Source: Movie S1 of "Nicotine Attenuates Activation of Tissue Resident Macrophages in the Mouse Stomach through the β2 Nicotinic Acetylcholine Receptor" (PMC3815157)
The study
The authors image calcium in resident macrophages in freshly dissected flat sheets of mouse stomach (C57Bl/6 males; muscle layers and myenteric plexus, mucosa and submucosa removed), and test whether nicotine affects how the macrophages respond to ATP, a danger signal for immune cells.

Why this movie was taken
It illustrates the basic ATP recording; the caption mentions no nicotine or blocker. Green is the calcium dye Fluo-4, loaded into the whole tissue, so cells other than macrophages may also be green; it brightens when calcium rises. Red is F4/80 antibody (APC), marking macrophages; it was imaged after the recording and overlaid. Single panel, widefield, x20 objective. In the methods, ATP (1 mM in the pipette) is puffed locally for 200 ms, about 3 s after recording starts. Caption: 26 images at 2 Hz, about 14 s, speeded up; the file has 89 frames, about 34 distinct, so frame-to-time matching is unsure. No clock or scale bar is visible; the puff is not marked in the frames seen.

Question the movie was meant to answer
Does the green calcium signal change during the recording, and if so in which cells and when?

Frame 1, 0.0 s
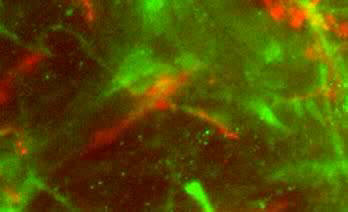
The resident macrophages of the mouse stomach wall sit here among the other cells of the muscle layers and myenteric plexus, a network of nerve cells and glia. F4/80 picks out a branched macrophage in the middle, its long processes reaching between neighbours, and a row of rounder macrophages along a strand-like structure, possibly a nerve bundle or vessel. Because F4/80 was imaged afterwards, it gives identity only; Fluo-4 alone can report a response.

Damaged or stressed cells leak ATP. In macrophages studied elsewhere, ATP opens P2X channels, letting calcium in, and activates P2Y receptors, which release calcium from the endoplasmic reticulum through IP3. That rise helps drive motility and the release of inflammatory mediators. The puff tests whether macrophages still in their tissue respond this way.

The tissue is presumably at rest, before the puff. The central macrophage's body and one process carry some Fluo-4 over their F4/80, but its other long process shows little. The brightest Fluo-4 cells, including a spindle-shaped one, lack clear F4/80 and may be muscle, interstitial cells, glia or neurons. Their brightness may reflect dye uptake as much as calcium, and widefield blur mixes layers, so only a change from this baseline will show signalling.

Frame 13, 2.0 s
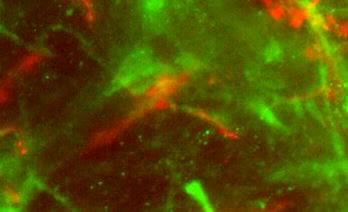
The tissue is still at rest: over these two seconds neither the macrophages nor their neighbours show a calcium rise beyond frame-to-frame flicker. Fluo-4 stays level in the central macrophage's body and processes and in the rounder F4/80-positive cells along the strand, so no spontaneous transient is seen. Resting cells generally keep cytosolic calcium low by pumping it out of the cell and back into the endoplasmic reticulum, and that balance probably holds here.

The bright cells without clear F4/80, including the spindle-shaped one, are equally steady. This argues against brief calcium spikes as the cause of their brightness and fits heavy dye uptake, though a sustained high calcium level remains possible. The tissue also holds its position, with no visible muscle contraction. ATP has probably not yet arrived, but since the puff is unmarked and timing uncertain, the flat signal alone cannot prove that.

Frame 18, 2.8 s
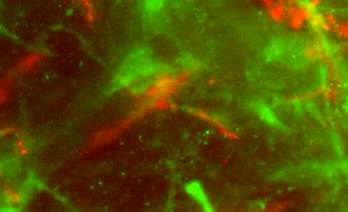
Calcium has begun to rise in one patch of tissue beside the strand, the first change here that exceeds flicker. Fluo-4 brightens faintly at 2.3 s, then by about a third at 2.8 s, in the space between a rounded, already bright cell and the F4/80-positive cells of the strand. Neighbouring outlines stay in place, so calcium entry or release explains this better than contraction.

Most of the patch lacks clear F4/80; glia, neurons or interstitial cells are candidates, and enteric glia elsewhere respond quickly to ATP through P2Y receptors. However, a rounded F4/80-positive cell at its edge gains nearly as much Fluo-4 in the same images. That macrophage may be among the first responders, or blur from the patch may account for its gain.

A much fainter rise runs along the strand, while the central macrophage and the spindle-shaped cell remain near baseline. Such a local start fits ATP arriving from the strand side. The rise begins slightly before the nominal puff at about 3 s, but that time is approximate and the puff is unmarked, so a spontaneous transient remains possible. Spread to other cells would favour ATP.

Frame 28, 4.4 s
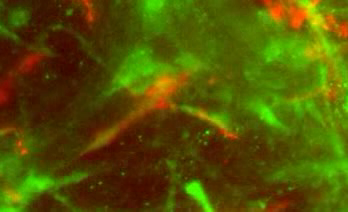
The calcium response has now reached the central macrophage. Fluo-4 rises abruptly in its long, previously dim F4/80-positive process, reaching nearly its full gain within one half-second image step. The rise is strongest in the distal swelling, where it more than doubles, and it stays up. The opposite process follows about a second later, its outer half first. The cell body changes little. The thin processes may respond more visibly because they have more membrane, and so more P2 receptors, per volume, although the swelling could belong to a second, overlapping macrophage.

In the same image as the swelling, a faint thread brightens beyond it, reaching toward a branched cell without clear F4/80 on the side away from the strand. That cell's body lights in the next image and its arm one image later, too fast for outgrowth. Calcium is probably rising within an existing arm, and the order permits relay from the macrophage at a contact. A round cell farther off lights too, and a small cell beside the rounder macrophages begins a steady rise.

This spread across separate cell types strengthens the case for ATP over a spontaneous transient. However, the process nearer the strand lit later than the farther one, so a simple front from that side is less secure. Receptor sensitivity, depth or cell-to-cell relay could also set the order.

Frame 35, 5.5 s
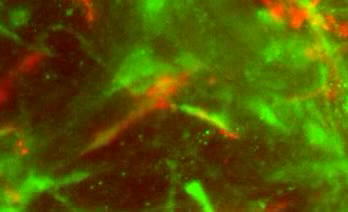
The calcium response is still recruiting cells while it deepens in the central macrophage. In the process nearer the strand the rise moves inward, its half nearer the cell body reaching half of its gain about 0.7 s after its outer half. That process now outshines the opposite one, whose earlier rise holds. The body itself gains only a few percent. Calcium is therefore probably handled locally along the cell; in microglia, process signals often stay local, and those that spread run toward or away from the cell body (PMC12772526). The inner stretch has less F4/80 than the tip, so it could partly be a neighbour's process lying alongside.

A broad cell beside the strand, without clear F4/80, rises steeply over about one second, and a smaller cell next to the spindle-shaped one brightens with it. The small cell beside the rounder macrophages continues its climb, while those macrophages show no clear change of their own. The broad cell lies near the strand yet responds after the central macrophage's first process, further weakening a simple front from that side. Delayed P2Y-driven store release or relay between cells could explain the lag. Early responders have not yet recovered, so calcium entry or release still matches or exceeds pumping.

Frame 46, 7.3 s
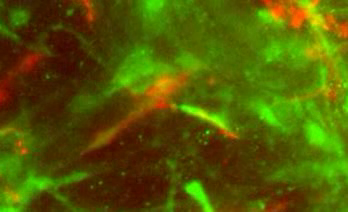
The response is still strengthening and reaching new cells, while one early responder has started to recover. On the side away from the strand, a faint oval cell without clear F4/80 gains Fluo-4 gradually, at the end of a thin extension from the large bright cell beside the central macrophage. Calcium may be passing along that extension, or this may be a separate cell that ATP reached late. A diffuse rise also surrounds a thin, curved F4/80-positive process at the tissue's far edge. A second macrophage could be responding there, although blur from a neighbour is equally possible.

In the central macrophage, the inner half of the process nearer the strand climbs by nearly half as much again, while its outer half levels off and the swelling of the opposite process barely dims. Supply still exceeds or matches pumping in most of the cell, but differs along it. The broad cell beside the strand also reaches its peak.

The body of the branched cell without F4/80 has lost about a fifth of its gain, while its arm holds. Other cells are still brightening, so bleaching or flicker is unlikely, and pumping has probably begun to outpace calcium supply there first.

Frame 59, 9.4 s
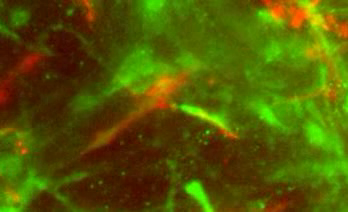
The tissue has moved from recruitment into recovery: no new cell clearly lights, and several responders are losing calcium at different rates. The branched cell without clear F4/80 fades steadily, losing about a third of its remaining gain along both body and arm, and the first patch and the broad cell beside the strand dim more modestly. Calcium is probably being pumped out of the cell and back into the endoplasmic reticulum faster than it arrives, perhaps because ATP is diffusing away and being broken down, or because its receptors desensitise.

In the central macrophage, the swelling of the first process to respond dims a little further. In the process nearer the strand the outer half also begins to fade, while the inner half, which rose last, holds its peak. Part of the difference may therefore be one of timing, with local calcium handling or an overlapping cell as further possibilities. The late oval cell gains slightly, then holds, as expected if it started later.

The spindle-shaped cell hardly changes, which makes general bleaching or focus drift less likely than real recovery, although its very bright signal may be saturated and hide a small loss.

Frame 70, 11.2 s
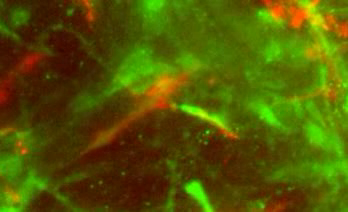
Recovery now includes the late responders, while one stretch of the central macrophage still resists it. The oval cell without clear F4/80 holds its Fluo-4 briefly, then fades by the latest frame. Its gain was therefore a transient, and it is recovering only seconds after it rose. Its fall also makes lasting dye leakage or cell damage a less likely cause of that gain.

The branched cell keeps fading in both its thin arm and its thicker body, each now down to little more than a third of its peak gain. The body looks brighter only because it was brighter before it responded, probably from more dye, so both parts are clearing calcium.

In the central macrophage, the swelling of the first process to respond and the outer half of the process nearer the strand each lose a little more Fluo-4, whereas that process's inner half stays at its peak. Continued entry there could offset pumping: in rat alveolar macrophages the sustained part of the ATP response needs outside calcium, while the first rise comes from stores (PMC2955664). An overlapping cell or partial dye saturation could also explain it. No new cell clearly responds, which fits a brief ATP stimulus that is now waning.

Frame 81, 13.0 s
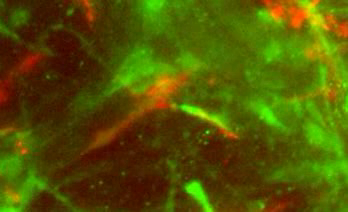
Recovery continues slowly and without new recruitment, and it now probably includes the stretch of the central macrophage that had resisted it. The inner half of the process nearer the strand loses about 6% of its gain, and the bright stretch narrows as the outer half fades further. The opposite swelling also declines slowly, but still holds roughly twice its starting Fluo-4; its F4/80 makes it look dimmer in the overlay. Pumping probably now slightly exceeds calcium supply along both processes. The slower decline of the inner half fits prolonged entry or local store release, but an overlapping cell remains possible.

Among cells without clear F4/80, the late oval cell fades further into its surroundings, and the broad cell beside the strand softens. The spindle-shaped cell stays bright, so fading is not uniform, although slight bleaching could contribute to the smallest losses.

The rounder macrophages along the strand still show no clear response of their own. They may have less dye, fewer P2 receptors or less exposure to ATP; this recording cannot separate these.

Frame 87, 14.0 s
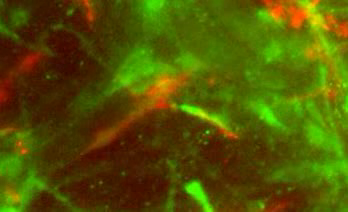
Calcium recovery has slowed to the point where this last second shows no clear new event. The late oval cell may fade slightly further, but the change is close to flicker. In the central macrophage, the inner half of the process nearer the strand keeps about 90% of its peak gain, while its outer half and the opposite swelling each keep about 60%, the swelling still at twice its starting Fluo-4. Residual entry or store release probably still nearly balances pumping, most of all in the inner half, though an overlapping cell remains possible there.

The recording therefore ends with the response incomplete. A delayed rise passed through several cells, including at least one F4/80-positive macrophage. Only the branched cell has recovered most of its gain; the first patch and the oval cell are about halfway, and the others less. That sequence fits a brief ATP stimulus, and in rat alveolar macrophages ATP likewise gives a rapid rise and slow fall (PMC2955664). Without a marked puff or a P2 receptor blocker the movie cannot prove ATP as the cause, or separate direct action on the macrophage from relay by neighbours. The rounder macrophages along the strand still show no clear response of their own.

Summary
Resident macrophages of the stomach muscle wall sit among nerve, glial, muscle and interstitial cells. ATP leaking from injured cells can act on P2X channels and P2Y receptors, raising calcium until pumps clear it. Here the tissue was steady until about 2 s. By 2.8 s calcium rose in a patch beside the strand, mostly without clear F4/80 but including the edge of one F4/80-positive cell. By 3.6 s one long process of the central F4/80-positive macrophage had brightened. The opposite process followed from about 4 s, its rise moving inward, while the body changed little. Other cells without clear F4/80 joined until about 7.3 s, including a branched cell, a broad cell and a late oval cell.

From 9.4 to 14.0 s recovery was partial and uneven. The branched cell lost about four fifths of its gain and the first patch half. The inner half of the process nearer the strand kept about 90%; its outer half and the opposite swelling kept about 60%. Serial activation fits ATP spreading, relay between cells, or both.

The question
Yes, Fluo-4 changes, in several cells at different times. The 0.0 and 2.8 s frames show the first rise, beside the strand. Against 0.0 s, the 7.3 s frame shows gains along both processes of the central macrophage and in several neighbours. The 11.2 and 14.0 s frames show uneven recovery, with most responders still above their starting level. The rounder macrophages show no clear response of their own, although a cell beside them responds strongly.

The movie therefore answers the question clearly for change and order, but only partly for cell identity, because blur and overlap blend neighbours. The file holds 26 evenly spaced images, so times are good to about half a second. The first rise comes slightly before the nominal puff at about 3 s. With no marked puff, control or blocker visible, the movie does not prove that ATP was the cause.

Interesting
First, the central macrophage responds in parts. Its far process rises within one image; the other rises about a second later, from its outer half inward, and the inner half then barely recovers while the body hardly changes. Calcium may be handled locally, as in microglial processes (PMC12772526), with prolonged entry in one stretch. I am only moderately sure, since that stretch may belong to a neighbour. Confocal imaging with a macrophage-restricted calcium indicator would test this, followed by calcium-free solution and P2X blockers.

Second, the order suggests relay at two places. A patch mostly without F4/80 responds before the central macrophage, and a thread beyond that macrophage's far process brightens just before the branched cell it points to. The order is fairly secure, but relay is speculative: a macrophage at the patch's edge may have responded with it, and ATP could simply arrive at different times. Glia-specific calcium indicators, a moved pipette, and blockers of P2Y receptors or connexin hemichannels could separate these.

Third, the rounder macrophages stay quiet although cells beside them respond. They may be a subset with few P2 receptors, or simply poorly loaded with dye. Only about 58% of isolated rat alveolar macrophages responded to ATP (PMC2955664), so silent cells would not be unusual. I am confident only that no clear rise was seen. Ionomycin at the end would check loading, and receptor staining would test the rest.

